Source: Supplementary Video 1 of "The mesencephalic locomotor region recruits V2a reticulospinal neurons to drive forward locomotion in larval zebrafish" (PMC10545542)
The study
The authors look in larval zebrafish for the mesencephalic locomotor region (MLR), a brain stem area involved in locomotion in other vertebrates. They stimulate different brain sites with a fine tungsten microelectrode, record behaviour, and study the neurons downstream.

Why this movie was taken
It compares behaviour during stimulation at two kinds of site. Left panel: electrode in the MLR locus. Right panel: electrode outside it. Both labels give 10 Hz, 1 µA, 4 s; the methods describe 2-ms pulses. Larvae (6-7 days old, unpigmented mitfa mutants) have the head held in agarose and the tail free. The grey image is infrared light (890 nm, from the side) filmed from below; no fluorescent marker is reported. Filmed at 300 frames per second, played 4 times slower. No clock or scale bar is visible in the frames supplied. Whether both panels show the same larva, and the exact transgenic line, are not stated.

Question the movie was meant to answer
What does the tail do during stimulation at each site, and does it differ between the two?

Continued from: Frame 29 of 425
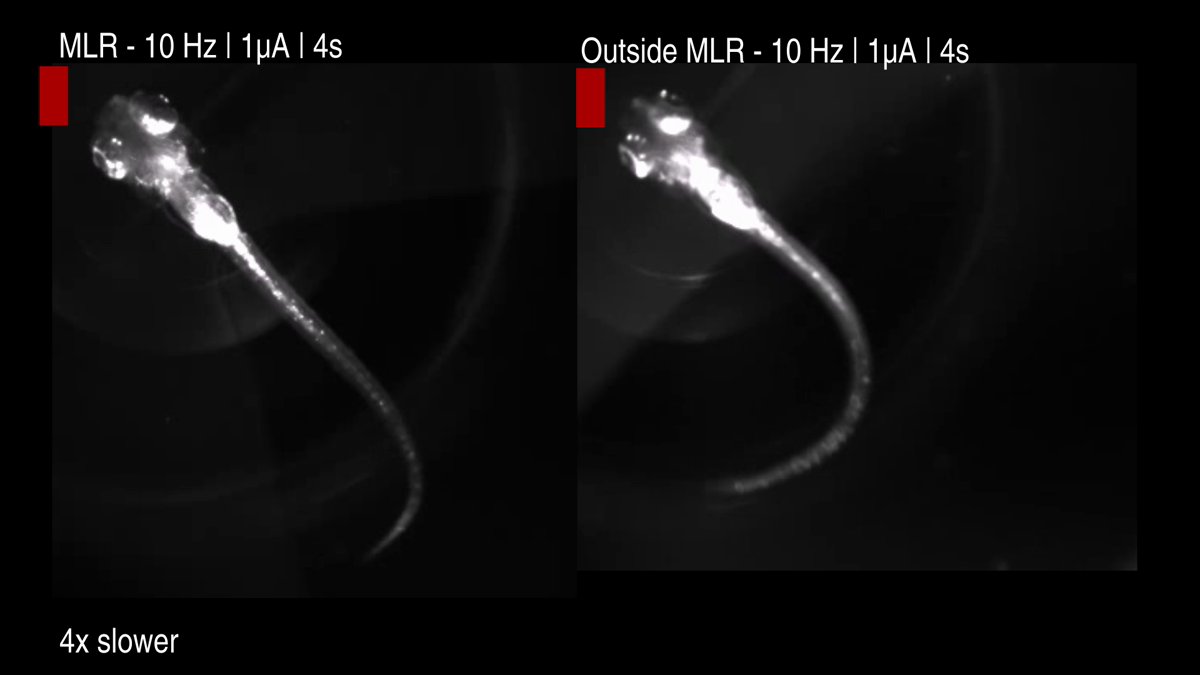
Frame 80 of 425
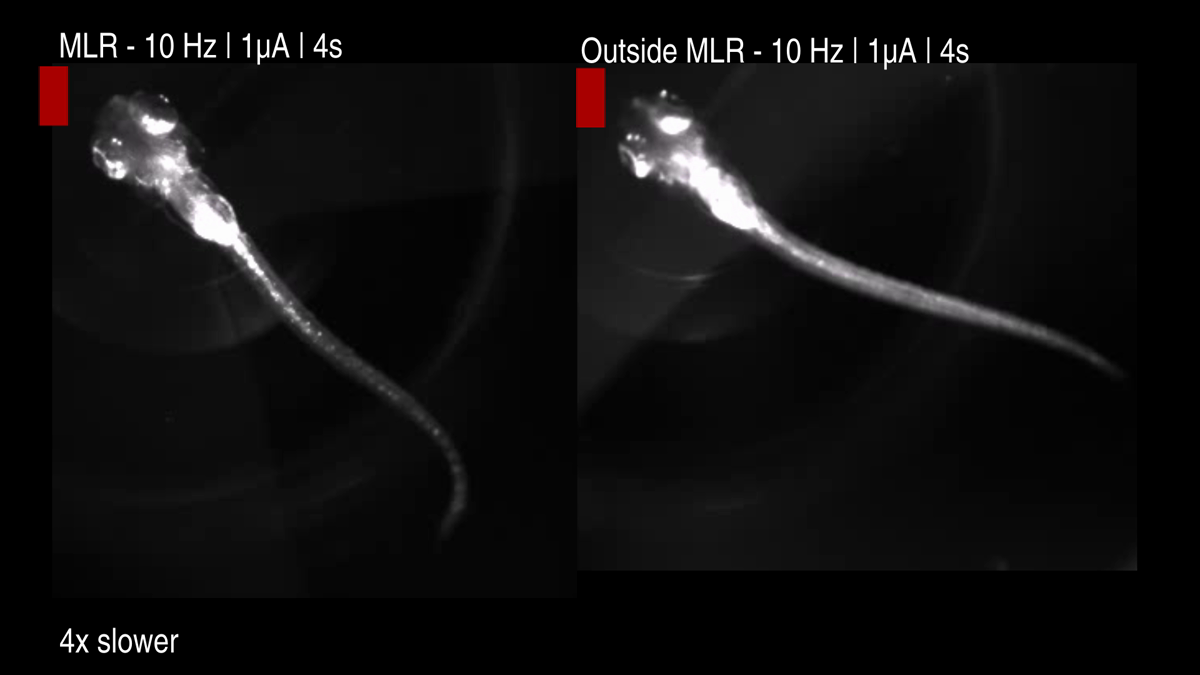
The spinal cord of the MLR larva has settled into sustained, alternating swimming. From the second bend onward the tail beats left and right without a pause at about 20 Hz, a 50 ms cycle on the earlier timing estimate, as bends travel tailward. The slow, lopsided cycle that preceded the second bend does not recur, so excitation from successive pulses probably sums in reticulospinal or spinal neurons and bridges the gaps. The rate is very close to two cycles per pulse, so the pulses may also entrain the rhythm.

The larva stimulated outside the MLR shows no such rhythm, but its response changes side. About 100 ms after the second C, the tail is flung across the midline into a bend on the opposite side within some 30 ms. Another 100 ms later it curls deeper on that new side, into a near loop, and then unwinds slowly over about 0.3 s. The trunk finally makes a smaller, abrupt bend further to this side, with the tail end lagging and then following. The spacing fits pulse-evoked contractions, though no distinct response stands out during the slow unwinding, when further pulses were due. My earlier idea of a fixed side bias therefore fails: this site can recruit either side, but one side at a time and without rapid left-right alternation.

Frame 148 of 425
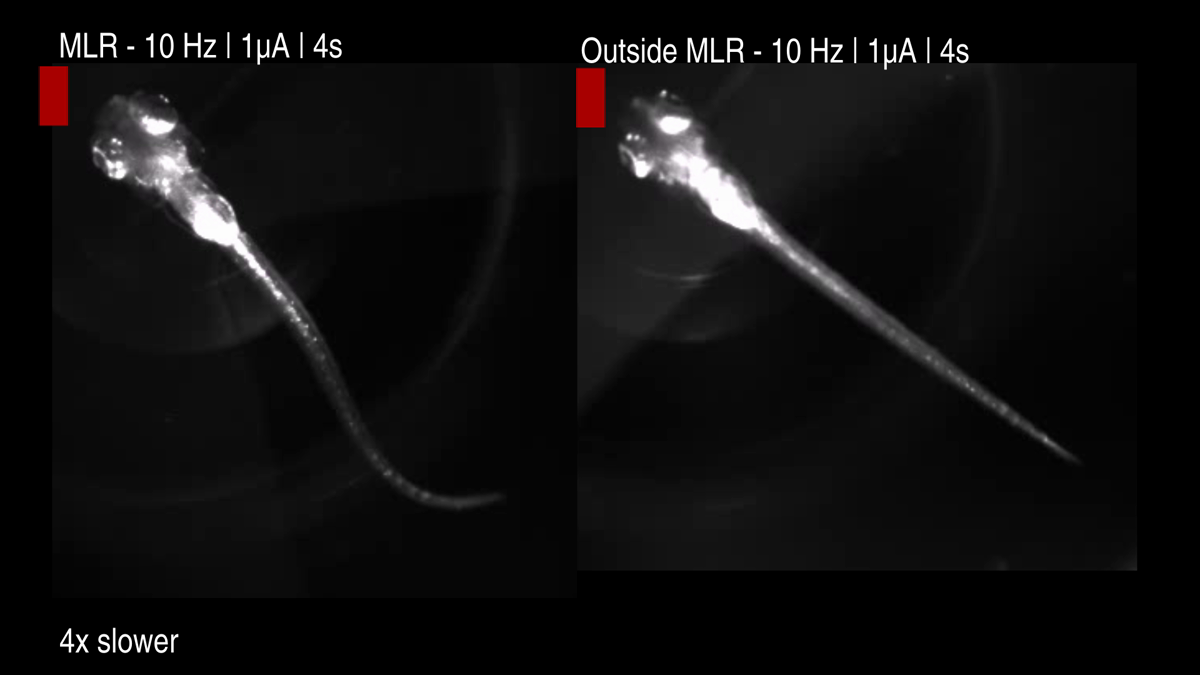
The MLR larva's spinal cord is still producing alternating swimming, about 1.3 s into stimulation on the earlier timing estimate. The beat has held close to 20 Hz, two cycles per pulse interval, while the side-to-side sweep has grown slightly; only the latest cycles lengthen toward 55-60 ms. Trunk and rear tail often curve in opposite directions, the sign of a bend still travelling tailward. Repeated pulses have thus maintained drive to the cord with no obvious fatigue, probably through summed reticulospinal excitation, and the steady two-to-one ratio would fit entrainment by the pulses.

The larva stimulated outside the MLR has lost its sustained side bend. Its tail unwinds gradually and now lies straight, some 6 degrees off its starting line. On the way the trunk gives brief, abrupt twitches roughly 100 ms apart that become much smaller than the early bends. The pulses therefore probably still reach the motor pathway but evoke ever less contraction. Synaptic depression, growing inhibition or reduced excitability along this pathway could explain that; later pulses will show whether the decline continues.

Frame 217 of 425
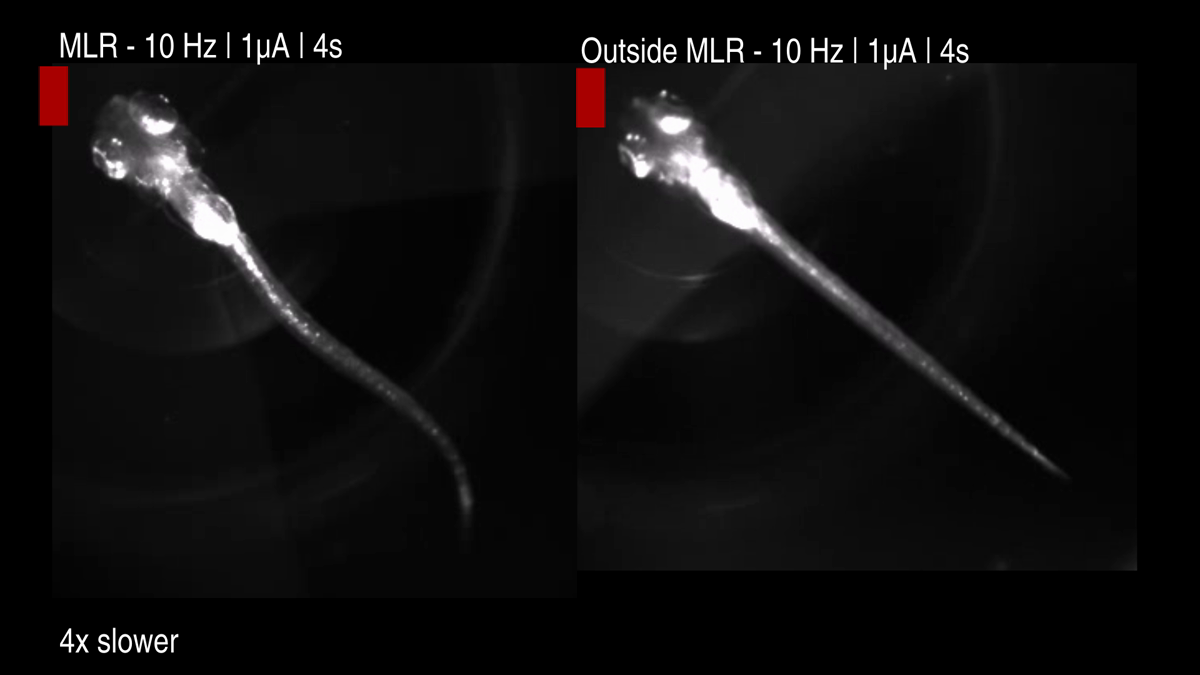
The MLR larva's spinal cord is still generating alternating swimming, about 2 s and some 20 pulses into the train on the earlier timing estimate, but its output has wavered. The beat has slowed from 20 Hz to about 17-18 Hz. From about 1.75 to 1.95 s the side-to-side sweep shrank to roughly half, without losing a cycle, and it has since recovered. The recovery argues against simple muscle fatigue; descending drive or spinal recruitment probably dipped briefly. There are now about 1.7 cycles per 100 ms pulse interval, which weakens my idea of strict two-per-pulse entrainment at this stage. Pulses more likely supply tonic excitation while spinal circuits set the tempo.

The larva stimulated outside the MLR lies almost straight, its tail settling slowly toward its starting line. Small trunk twitches of about 1-2 degrees at most still break the quiet, many of them about 100 ms apart. This pathway has therefore not fallen silent: pulses probably still evoke weak contractions, but far too little to bend the tail as before. Synaptic depression or inhibition could hold the response down.

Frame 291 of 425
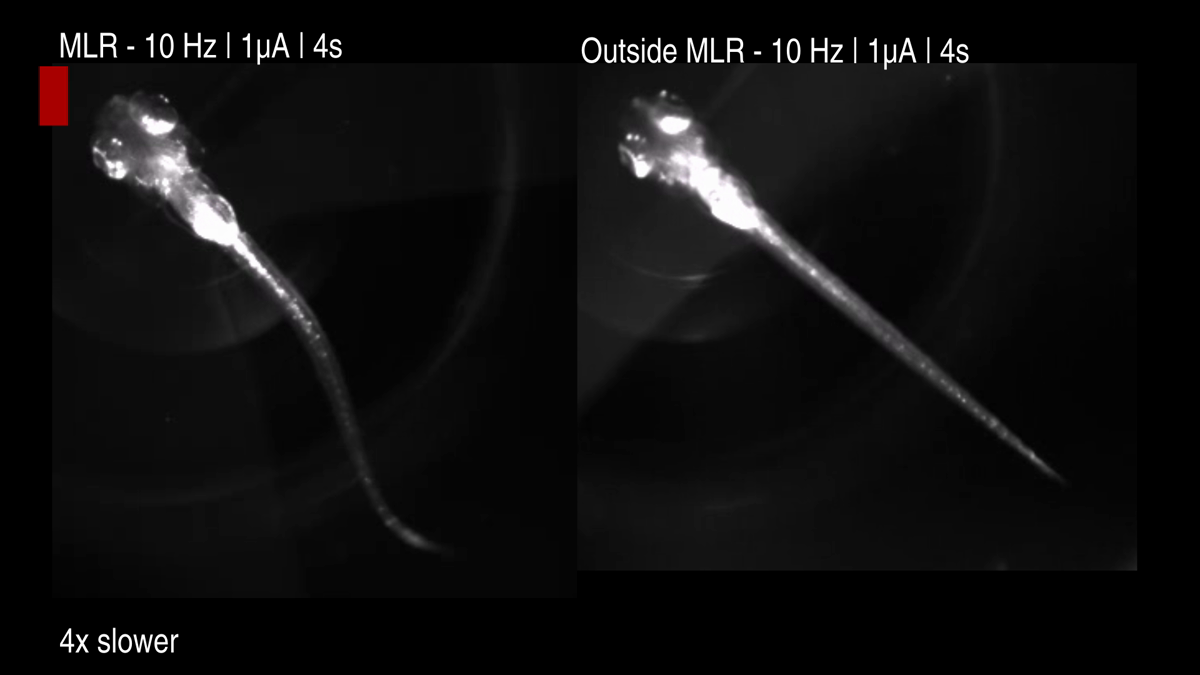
The MLR larva's spinal cord is still producing alternating swimming, about 2.7 s into stimulation on the earlier timing estimate. Its tail swings from one side through the midline to the other and back in roughly 60 ms (about 17 Hz). Front and rear segments still curve in opposite directions as bends travel tailward. Sweeps are full again and the tempo has slowed only slightly, so the drive shows no clear decline, consistent with repeated pulses sustaining reticulospinal excitation.

The larva stimulated outside the MLR gives a last tiny twitch just as its stimulation marker disappears, about 2 s after onset, and then lies still apart from a very slow drift toward its starting line. The marker of the MLR larva persists. Because the small twitches stop when the marker goes, the marker probably does follow the pulses, and this larva seems to have received only about 2 s of stimulation despite the 4 s label. Its present rest therefore no longer tests the site; the dwindling response while the marker was on still does. No rebound movement follows the end of the marker.

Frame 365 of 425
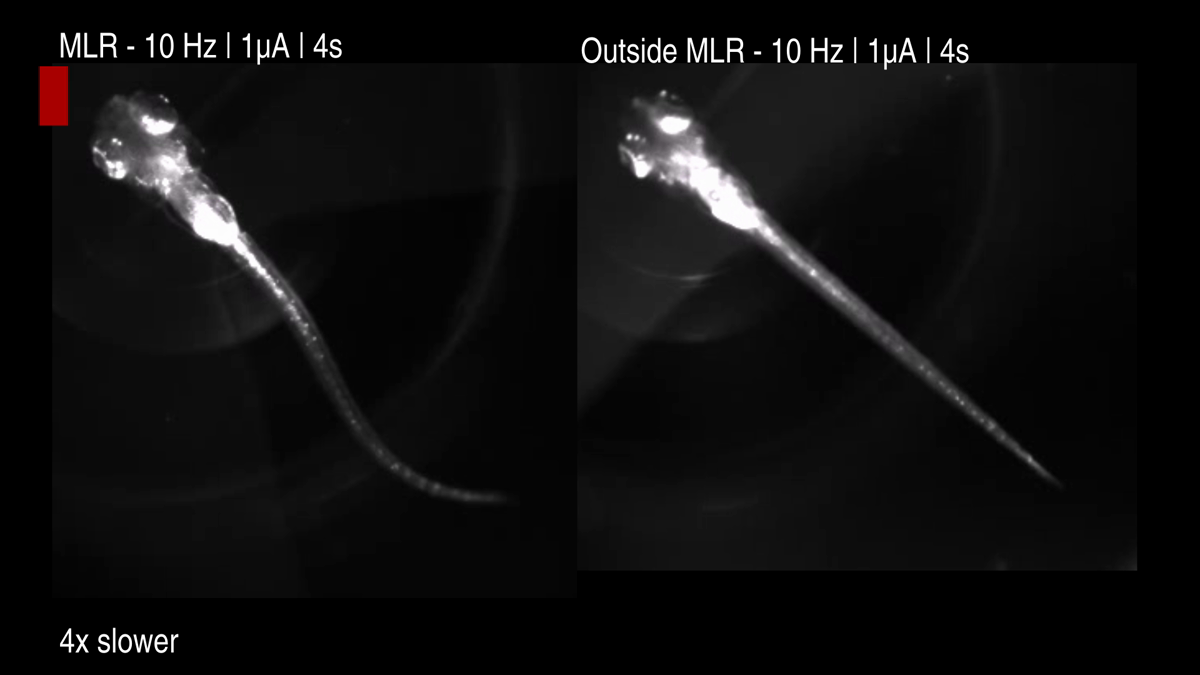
The MLR larva's spinal cord is still generating full left-right swimming about 3.5 s into stimulation on the earlier timing estimate. A bend to the first side moves from mid-trunk into the rear tail, the tail then whips rapidly across the midline to the other side, and it starts back, all in roughly 60-65 ms (about 16 Hz). That is at most marginally slower than before, and sweeps to both sides remain large, so descending drive, commissural alternation and axial muscle are all holding up.

Spontaneous larval bouts typically last only a few hundred milliseconds. Swimming this long suggests that repeated MLR pulses keep renewing reticulospinal excitation and override whatever normally ends a bout. Whether it outlasts the pulses remains untested while the marker is on.

The larva stimulated outside the MLR stays straight and still with its marker off, so no delayed or self-sustaining swimming is visible in this window.

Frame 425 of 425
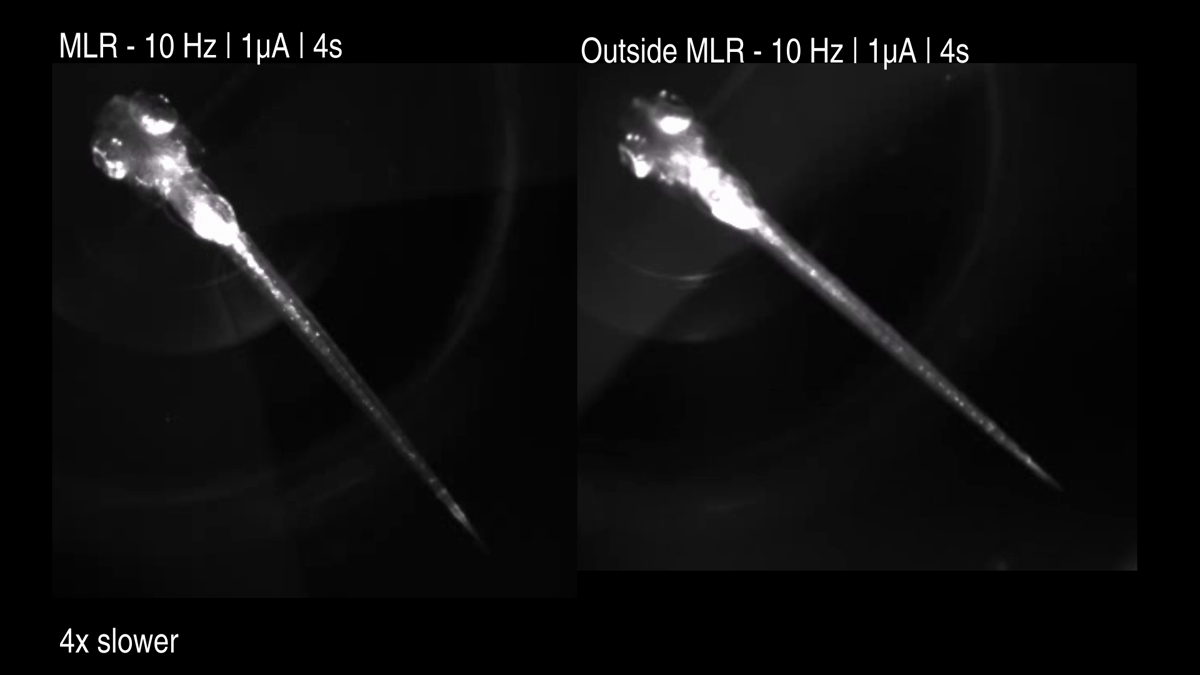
The MLR larva's spinal cord stops producing swimming as soon as the stimulation marker goes. Up to the marker's last frame, about 3.8 s after onset on the earlier timing estimate, the tail beats at about 16-17 Hz with full sweeps. Within roughly 30 ms of its disappearance the bend has collapsed and the tail is nearly straight. One small beat, mostly in the rear tail, follows, and by about 80-100 ms the tail lies still, about 2 degrees from its starting line, and stays so to the end.

The rhythm therefore outlasts the train by about one weak beat at most. It depends on pulses renewing reticulospinal excitation, which probably decays once they end, rather than on a self-sustaining state. Fatigue is unlikely, because the last beats before offset were full-sized. In lampreys, a set of reticulospinal "stop cells" makes the end of MLR-evoked locomotion more abrupt (PMC10098025); whether anything similar acts here, the tail cannot show.

The other larva remains still. In this pair, then, MLR stimulation sustained left-right swimming, whereas stimulation outside it evoked one-sided bends that dwindled to small twitches. One example per site cannot show how general that difference is.

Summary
Brain stem stimulation excites descending pathways, probably reticulospinal neurons, which recruit spinal circuits to contract the axial muscles. Times assume about 10 ms per frame. Both larvae rested until the markers appeared, about 0.16 s into the record, then bent at once to the same side. In the MLR larva, the bend became a travelling, alternating wave within tens of milliseconds. After one slowed, lopsided cycle, left-right beating ran without a break at about 20 Hz for the first 1.3 s, then slowed to about 16-17 Hz. Sweeps halved briefly near 1.75-1.95 s and recovered. Swimming collapsed within about 30 ms of the marker disappearing, with one weak beat left. Excitation renewed by pulses, with spinal circuits shaping the beat, probably explains this. In the other larva, two C-bends to the first side came about 100 ms apart, the third response swung to the opposite side and the fourth deepened that bend. The tail then unwound slowly, and later responses dwindled to small trunk twitches that stopped when its marker did.

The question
MLR stimulation produced sustained left-right swimming (frames 19-395), whereas stimulation outside it produced one-sided bends (17-49, 78), then small twitches (to about 219), then quiet. The difference is clear for this pair, but the movie answers only in part overall. The first bends were similar, so what separates the sites is whether alternation follows and persists. The outside marker lasts from frame 17 to 219, about 2 s, and the MLR marker from 17 to 395, about 3.8 s, although both labels say 4 s. The outside larva's twitches end with its marker, so the marker probably tracks its pulses and only the first 2 s are a matched comparison. One example per site cannot establish generality.

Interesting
1. The MLR larva beats at almost exactly two cycles per pulse for about the first 1.3 s, then slows to about 1.6-1.7 cycles per pulse. Early entrainment giving way to a free-running spinal rhythm could explain this; so could a rate that only happened to match at first. The rates are fairly certain, the cause is not. Vary pulse rate while recording reticulospinal neurons: an entrained beat should shift with it.

2. The outside larva's bends switch sides at the third response, then shrink to small twitches while the marker is still on. The switch and the decline are fairly certain; the cause is not. Synaptic depression, growing inhibition or changing recruitment could each contribute. Image descending neurons on both sides pulse by pulse, and repeat after rest.

3. The outside larva's tail is straight at 1.3 s but about 6 degrees off its starting line, away from the first bends, and creeps back to about 2 degrees by the end. The MLR larva also ends about 2 degrees off. Lingering one-sided muscle tone could explain the slow return, as could a shift in the agarose or passive relaxation. Low confidence. Record motor nerves on both sides, and check whether neuromuscular blockade abolishes the offset.

